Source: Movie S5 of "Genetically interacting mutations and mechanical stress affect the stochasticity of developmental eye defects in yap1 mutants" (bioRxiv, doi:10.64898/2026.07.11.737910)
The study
The authors ask why coloboma, an eye defect in which the choroid fissure on the ventral side of the optic cup stays open, appears in only some eyes of yap1 nl13 mutant zebrafish. They combine live confocal imaging with genetic, drug and temperature treatments.

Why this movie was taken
It belongs to a set of time-lapses comparing wild-type and yap1 nl13/nl13 eyes at fissure stages (set stated as 30-56 hpf). This one is probably the wild-type eye, but the paper's movie numbering is inconsistent, so the genotype is not certain. Single panel, living anaesthetised embryo in agarose, lateral view of one eye. Green: E1-bhlhe40:GFP, a transgene marking retinal pigment epithelium (RPE) cells. Grey: β-actin:HRAS-RFP, marking cell membranes and so cell shapes. The printed clock runs from 0 to 17 h 45 min over 72 frames, about 15 min apart. Scale bar 20 µm.

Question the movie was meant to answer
How do the RPE, the neural retina and the edges of the choroid fissure behave during this period?

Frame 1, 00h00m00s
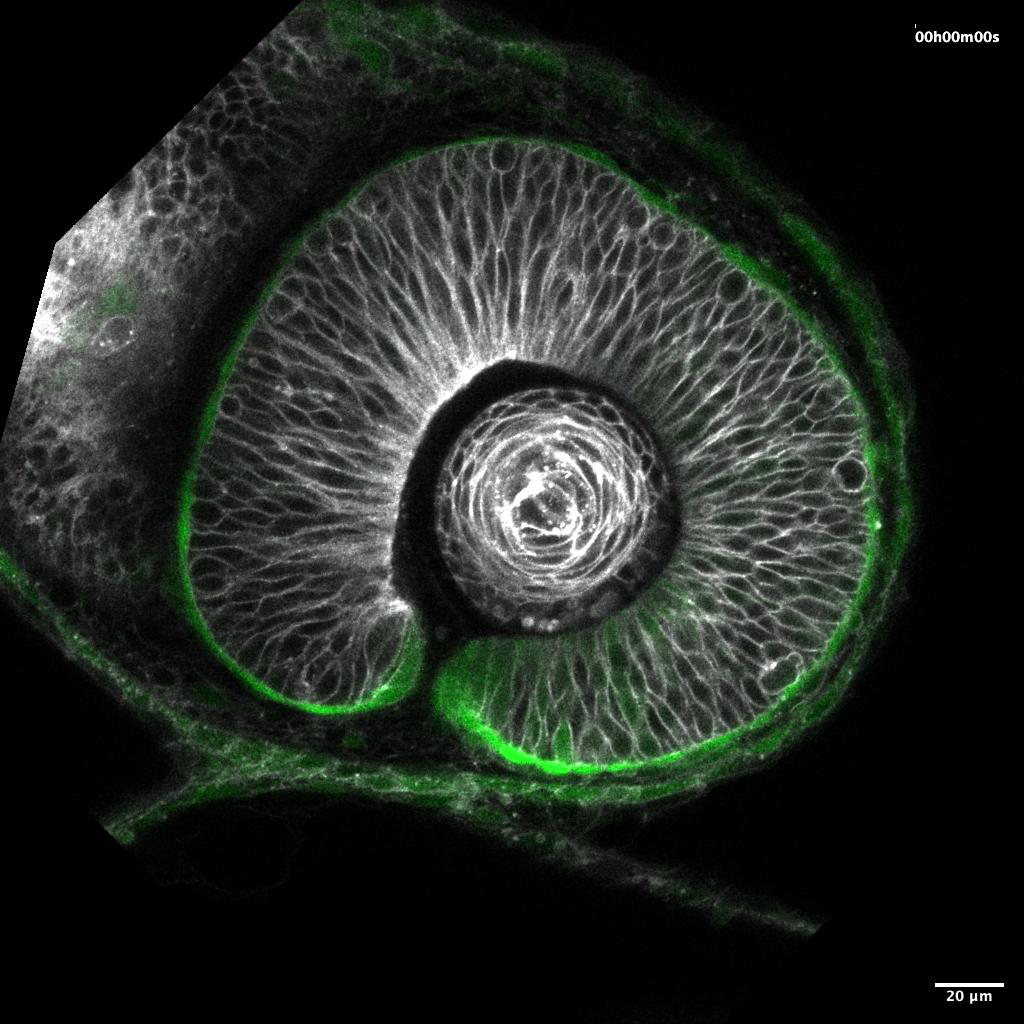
The eye is at the optic cup stage, with its ventral choroid fissure still open. Pseudostratified neural retina wraps around the lens, whose fibre cells show as concentric membranes. Retinal progenitors span from the basal surface facing the lens to the apical surface facing the RPE. Rounded cells lie along that apical edge, as expected when nuclei move there to divide, so the retina is still proliferating.

The RPE is already a very thin sheet around the back of the retina in this optical section. bhlhe40:GFP is strongest ventrally and continues into both fissure lips. It is also weaker in elongated retinal cells beside one lip, the one farther from the brain. These may be cells with mixed or not yet settled identity, or may hold GFP made earlier; one frame cannot tell.

From other work, RPE spreads by flattening and moving around the cup, while retinal cells turn in through the rim and fissure. The lips then meet, the basement membrane between them is broken down, and the tissues fuse, after periocular mesenchyme and vessels have used the gap. Here a narrow gap separates the lips. The movie tests whether RPE reaches the margins and the lips come together, steps that could fail in yap1 mutants; this eye is probably wild type.

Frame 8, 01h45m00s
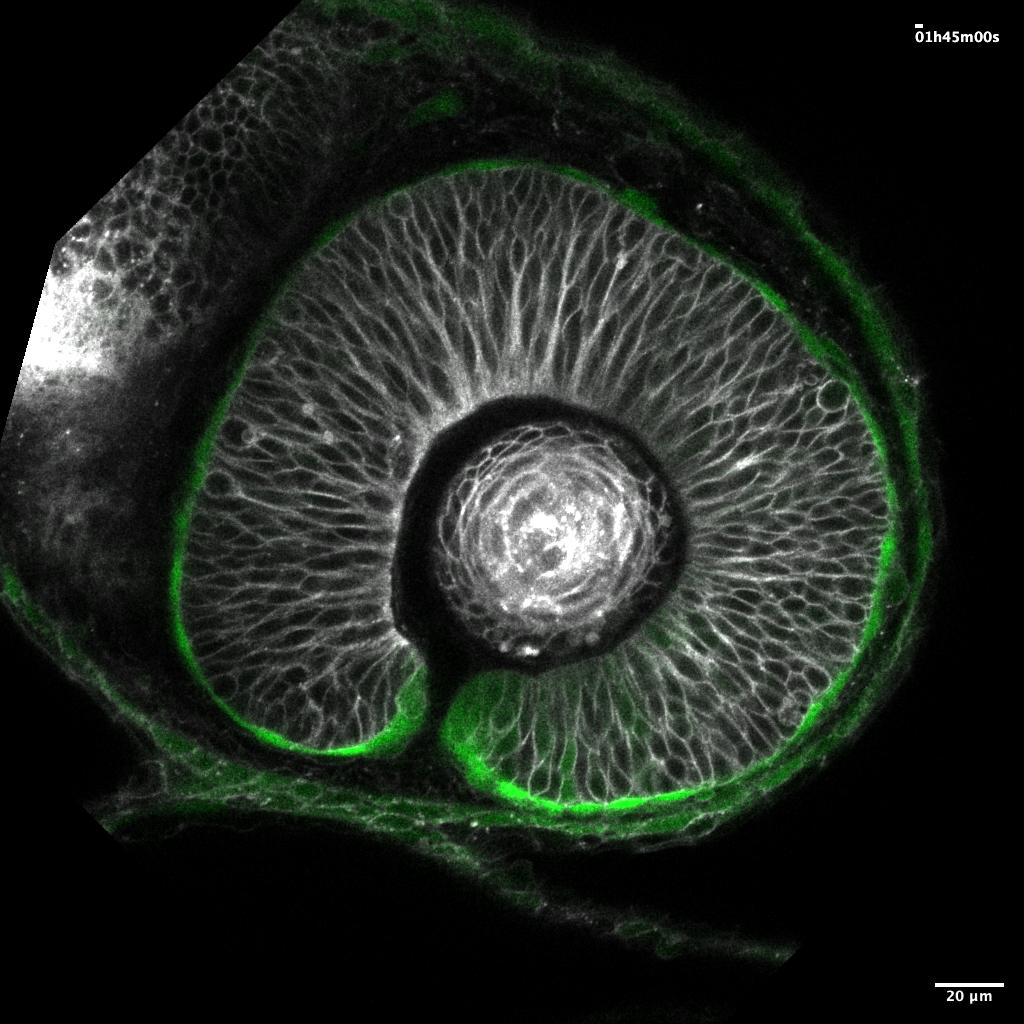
The two fissure lips stay apart over this interval and have not fused. Both keep smooth, rounded margins with a dark gap about as wide as before, so the RPE and retina are holding their arrangement at the fissure while the cup keeps growing. GFP-positive cells still line both lips, with no clear advance or withdrawal.

Meanwhile the retina keeps dividing. Rounded cells appear and vanish along the apical edge within one or a few 15-minute steps, including an adjacent pair in the ventral retina that was probably finishing division. This supports the earlier reading of apical mitosis. The cup looks a few percent larger, but the lens fibres are sectioned differently, so focal drift may contribute.

A wedge-shaped GFP-positive cell persists among unlabelled ventral progenitors, its broad end against the RPE. Its stability argues against brief signal flicker, but does not separate ongoing bhlhe40 expression from long-lived GFP.

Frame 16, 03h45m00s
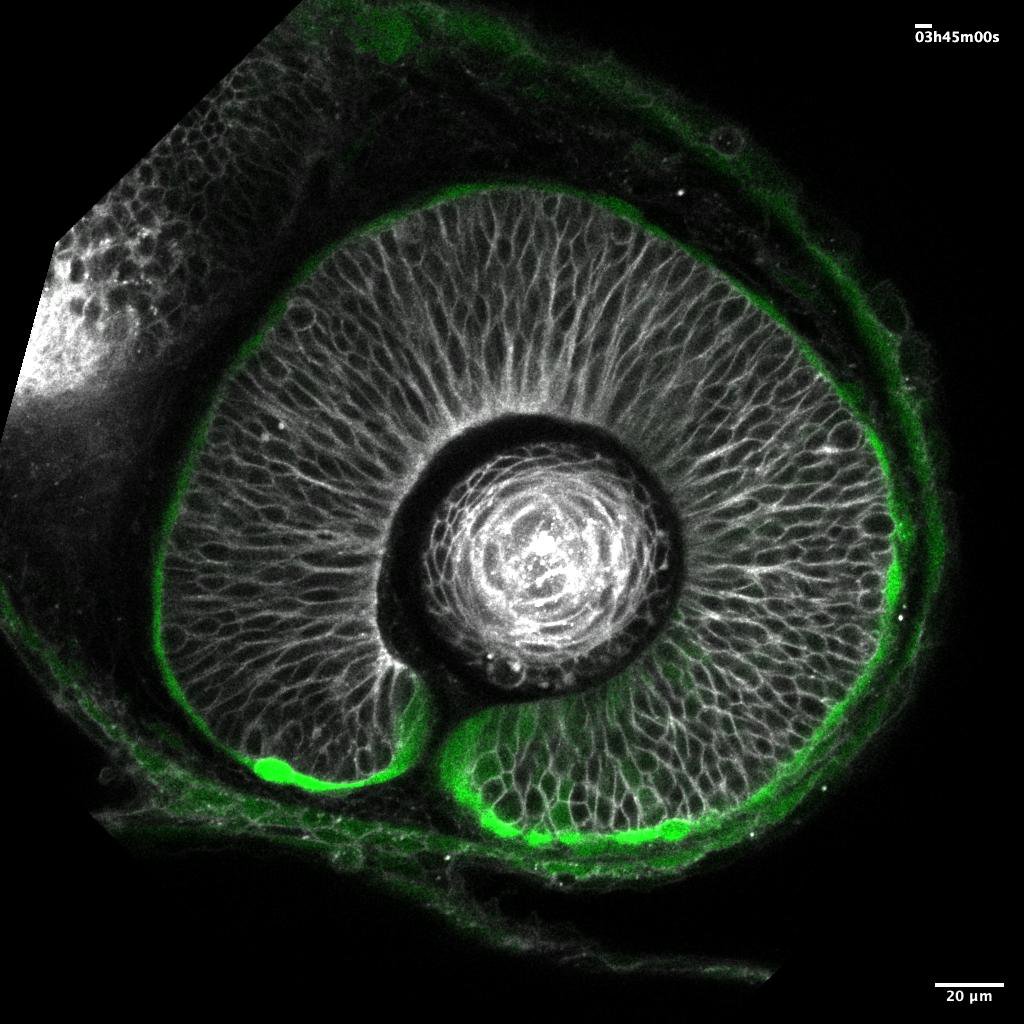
The fissure is still open, and the clearest change is in the RPE. On the lip nearer the brain, a swollen, very bright GFP-positive cell body stands out at 3h30 and 3h45, continuous with a thin process running toward the fissure. It is probably the thick, nucleus-containing part of a flattened RPE cell that moved along the cup into this plane. Rounding for division or a shift in focal depth could look similar. The RPE under the other lip turns from a smooth band into a lumpier one, consistent with cells thinning around their nuclei, so the sheet is probably still rearranging.

The lips keep their spacing, the narrowest gap fluctuating between about 4 and 7 µm. In the lip farther from the brain, several retinal cells beside the RPE now have broad, rounded apical profiles. Some are probably mitotic, but such a persistent cluster may also include cells cut obliquely where the retina curves. The wedge-shaped GFP-positive cell dims and changes outline after 2h00, yet a labelled cell still sits at the same place at 3h45, probably the same cell or its neighbour, and weak GFP remains in other elongated progenitors.

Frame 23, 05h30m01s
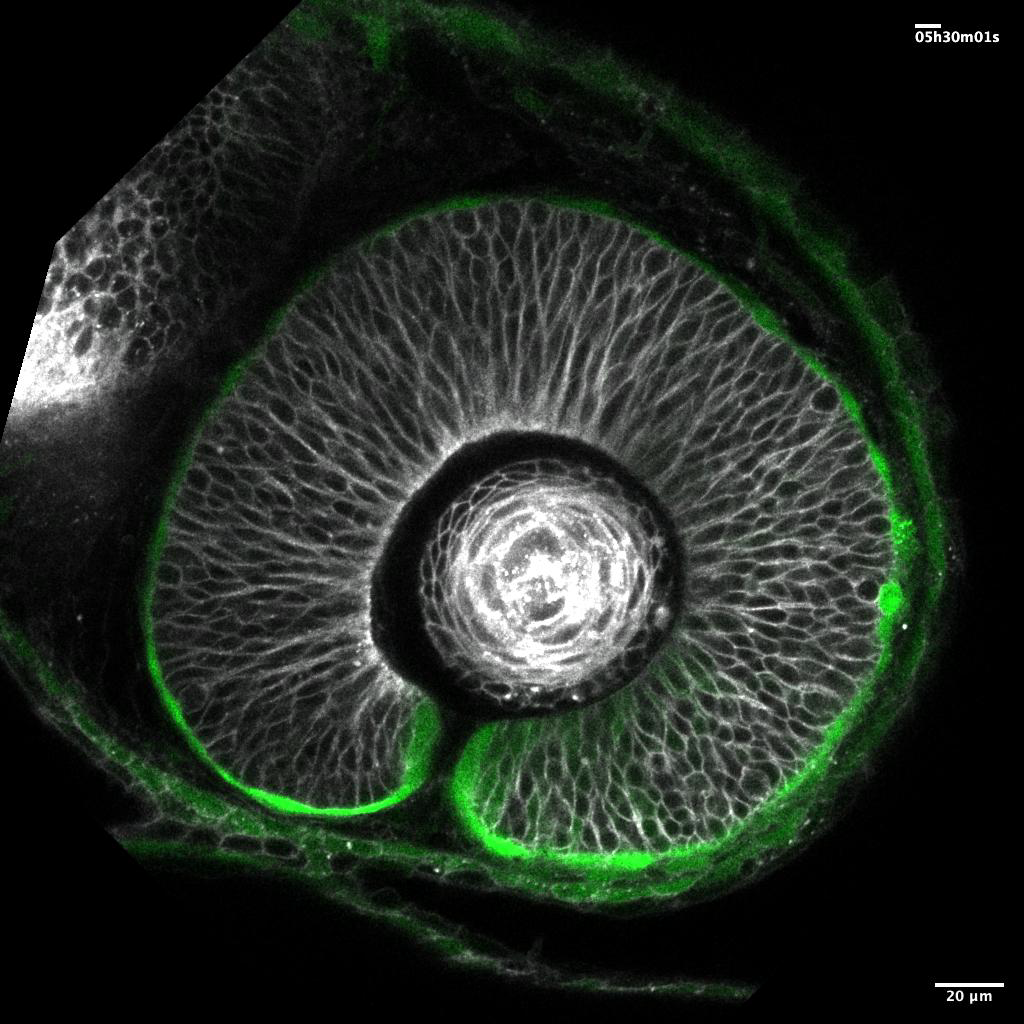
The ventral retina goes through a burst of divisions while the fissure stays open. In the lip farther from the brain, large rounded cells sit against the RPE at 4h00, fewer remain at 4h15, several return around 5h15, and almost all are gone at 5h30. This quick turnover favours mitosis over oblique sectioning for most of the earlier cluster. Rounded cells at 4h00 and 4h30 carry weak GFP, and the one at 4h30 is replaced at 4h45 by two smaller labelled cells side by side, probably its daughters. Some labelled cells in the retinal layer therefore still divide like progenitors, and daughters can hold GFP even without new bhlhe40 expression. In earlier embryos this reporter also gives a faint, passing signal in some retinal progenitors [PMC8530511], so weak GFP need not mean RPE identity.

The swollen RPE cell in the lip nearer the brain is gone by 4h00. A smaller bulge appears nearer the fissure at 4h15-4h30, then the sheet is thin and smooth. Rounding for division, a travelling cell body or focal drift all remain possible. A similar swelling appears in the RPE on the far side of the eye by 5h15-5h30.

Both lips remain GFP-lined and separated by a gap of about 5-8 µm, without clear convergence.

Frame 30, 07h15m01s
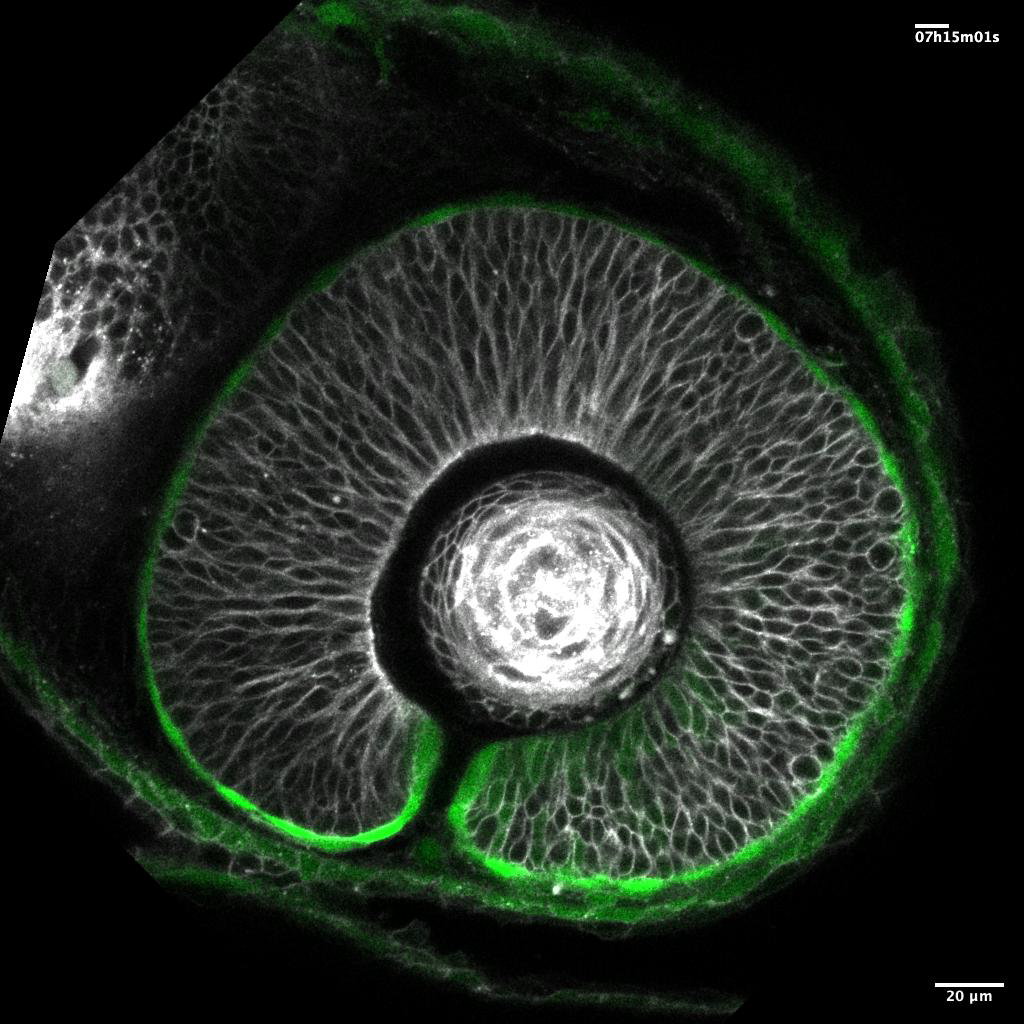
The fissure remains open, but its shape is changing as the cup grows around it. The retina is about 3% wider in this section, though drift in depth could contribute. The GFP-lined lips keep their smooth edges and a narrowest gap of about 7-8 µm, slightly wider than before, while the flared outer part narrows. The slit between the lips is therefore longer and more parallel than at the start, when only their rounded tips faced each other closely.

The RPE bulges on the far side, present at 5h30, flatten into a thinner, uneven band by 7h15. Other rounded GFP-positive bodies appear briefly around 6h30, at the outer edge of the lip farther from the brain and farther along its RPE. This is consistent with cell bodies moving or RPE cells rounding, but no division is resolved. A faint GFP-positive patch also lies at the outer mouth of the fissure. It is separate from both lips, so it is more likely periocular mesenchyme than an RPE edge; this reporter also labels a few neural crest cells around the eye [PMC8530511].

Mitotic-looking rounded cells come and go in the same lip, then several line the far-side apical surface at 7h15. Weak GFP persists in elongated progenitors reaching toward the lens, so the labelled retinal population is not a passing signal.

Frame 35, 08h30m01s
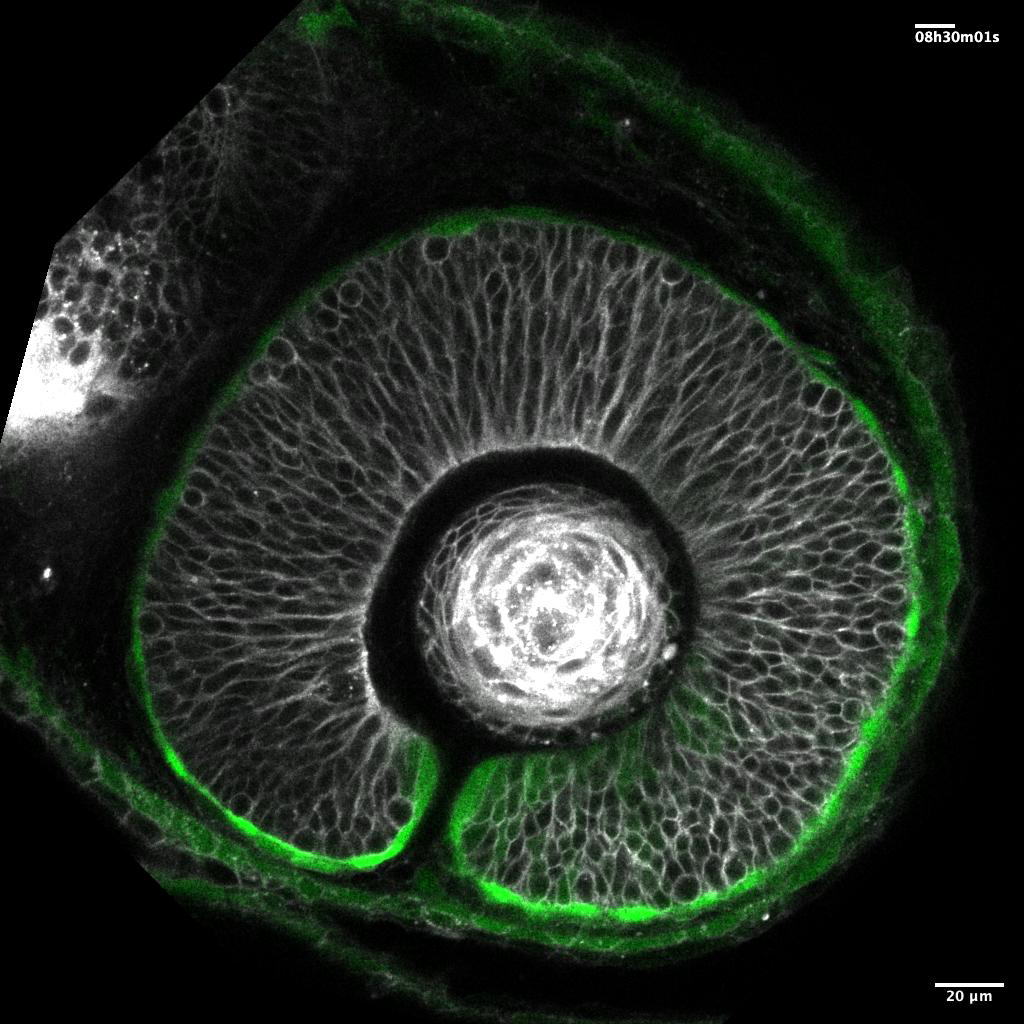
The retina is still expanding by division, now around more of the cup, while the fissure stays open. At 7h15 only a few rounded cells sat against the RPE; by 8h30 roughly twice as many are scattered along the apical edge, including the previously quiet dorsal retina and the lip nearer the brain. Two large ones beside the ventral RPE at 8h00 are no longer a matching pair by 8h15, again fitting mitosis. Unsynchronised progenitors could produce this by chance, so it need not be a coordinated wave.

The RPE at the outer corner of the lip nearer the brain swells at 7h45 and is thin again by 8h00. That brevity argues against a slowly travelling cell body, but rounding and a focus shift remain possible.

Inside the fissure, GFP-positive cells form a thicker, dimmer lining than the flat RPE behind the retina, so marginal cells are probably less flattened or less fully RPE-like. The lips show no net approach, and weak GFP persists in neighbouring elongated progenitors.

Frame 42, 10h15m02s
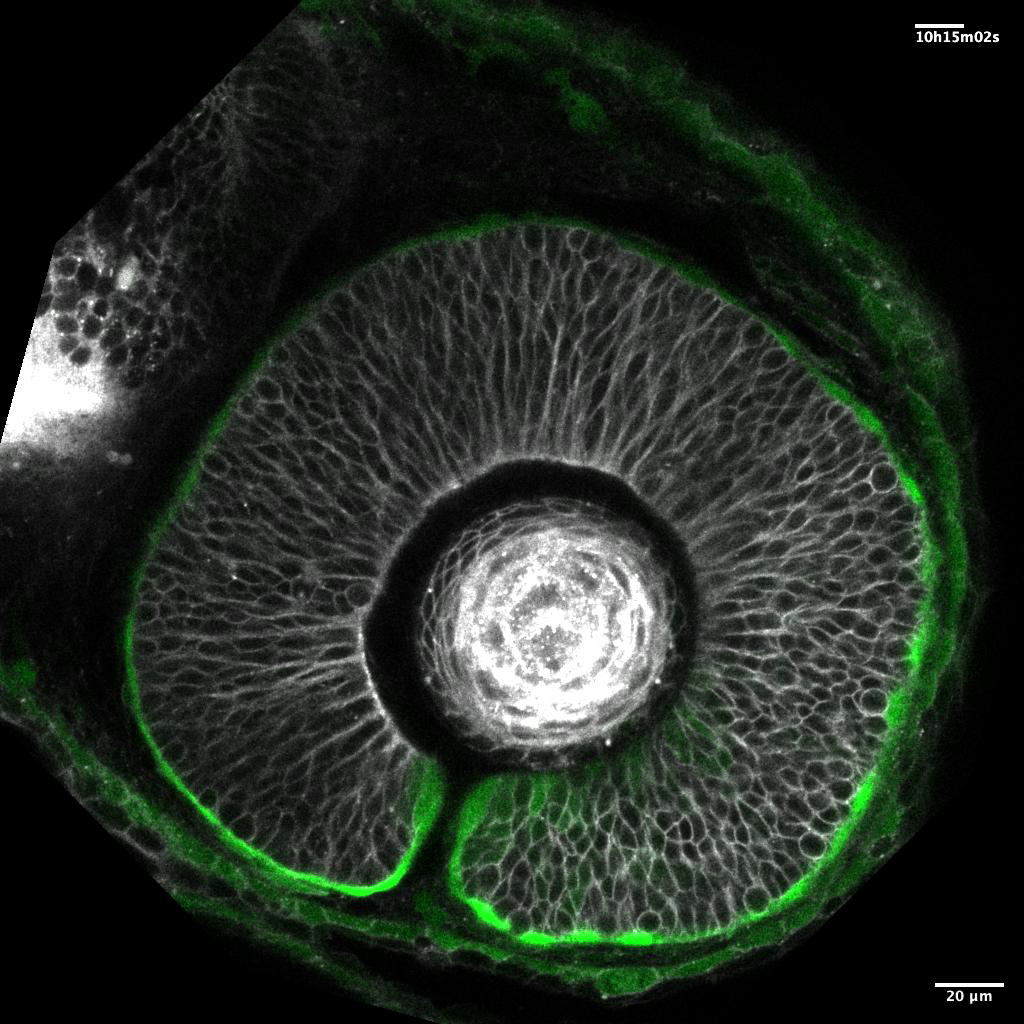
The RPE keeps flattening while the fissure stays open, and the lips start to draw together. Their narrowest gap peaks at roughly 8 µm around 9h15 and is about 5-6 µm by 10h15. Over the same period the closely facing part of the slit lengthens from about 20 to 30 µm, so the lips now oppose each other along most of their depth.

Under the lip farther from the brain, the nearly continuous GFP band resolves by 10h15 into separate lens-shaped swellings joined by thin stretches, as expected if each squamous cell bulges only around its nucleus. RPE under the other lip becomes a thin, even layer. Both changes fit cells spreading over a cup whose section has grown about 2%, although a slight depth shift could contribute. The marginal GFP-positive cells still line both lips in a thicker, dimmer layer. In other work, fissure-lining cells are cuboidal, intermediate between columnar retina and squamous RPE [PMC5826230].

Retinal progenitors round up in both ventral lips around 8h45-9h00, and by 10h15 scattered rounded cells lie mainly along the ventral and far-side apical surface. The wider mitotic spread at 8h30 was therefore brief, better explained by unsynchronised divisions than by a lasting shift. Weak GFP persists in the same ventral group of progenitors.

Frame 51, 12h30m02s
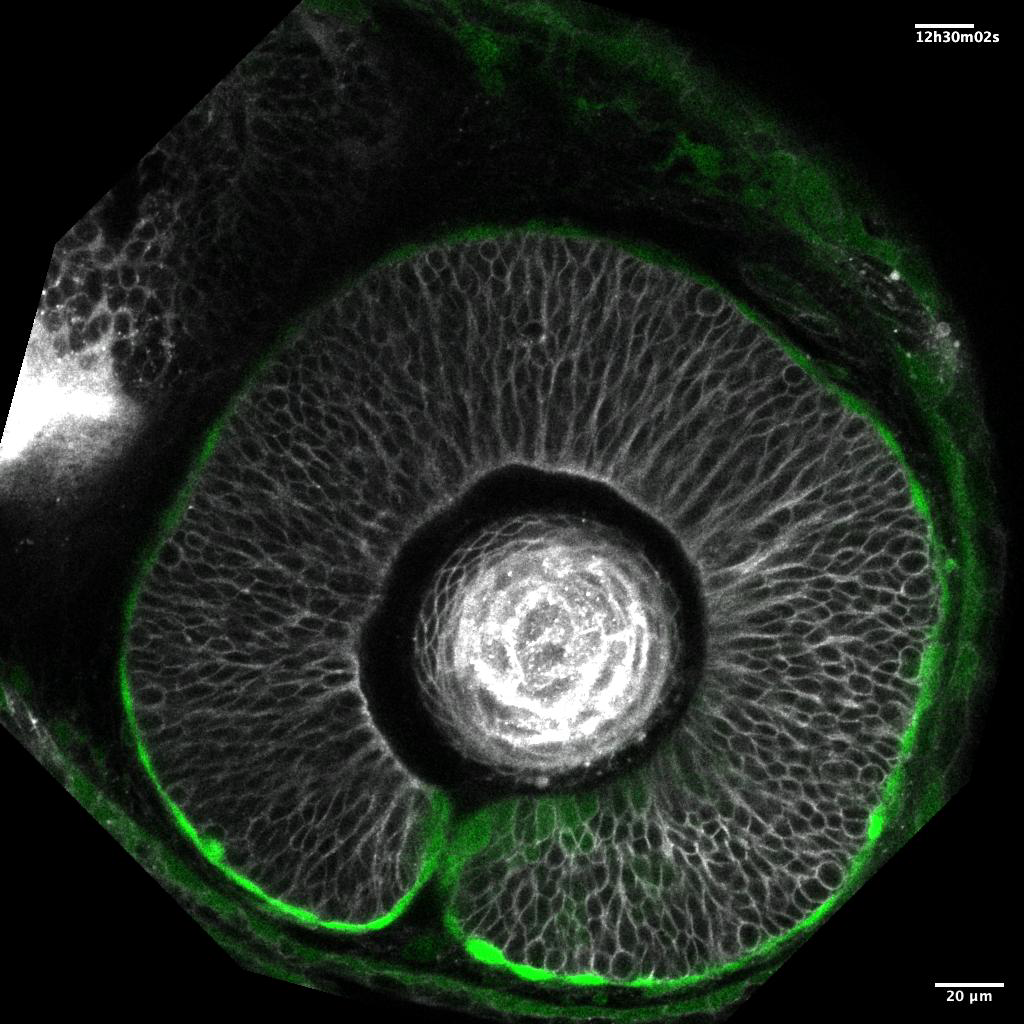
The choroid fissure lips now come together, after more than ten hours apart. The narrowest gap is about 6 µm at 10h30 and 4-5 µm at 11h00, and GFP from the two lips merges between about 11h15 and 11h45. Contact begins in the inner half of the facing lips, a little outward of their lens-facing corners, which leaves a small notch toward the lens and a wedge-shaped opening at the outer mouth. The contact then extends outward, shortening the wedge by about 10 µm by 12h30. This fits known zebrafish closure, where first contact is made in the upper third of the fissure [PMC7215994] and fusion travels along it like a zipper [PMC5826230]. The sudden change here may therefore be that front reaching this plane, although the section may also have drifted to a more closed depth.

The cells that meet are the thicker, dimmer lining, while bright, flat RPE stays around the outer corners. At 10h30-10h45, a large rounded GFP-positive cell sits in the lip farther from the brain, so labelled cells close to the margin probably divide. The section grows only about 2%, and blocking division does not prevent fusion in other embryos [PMC5826230], so growth is unlikely to be the main driver.

This is contact, not proven fusion: basement membrane is unlabelled, and its breakdown would have to follow. Closure favours, but does not establish, a wild-type eye.

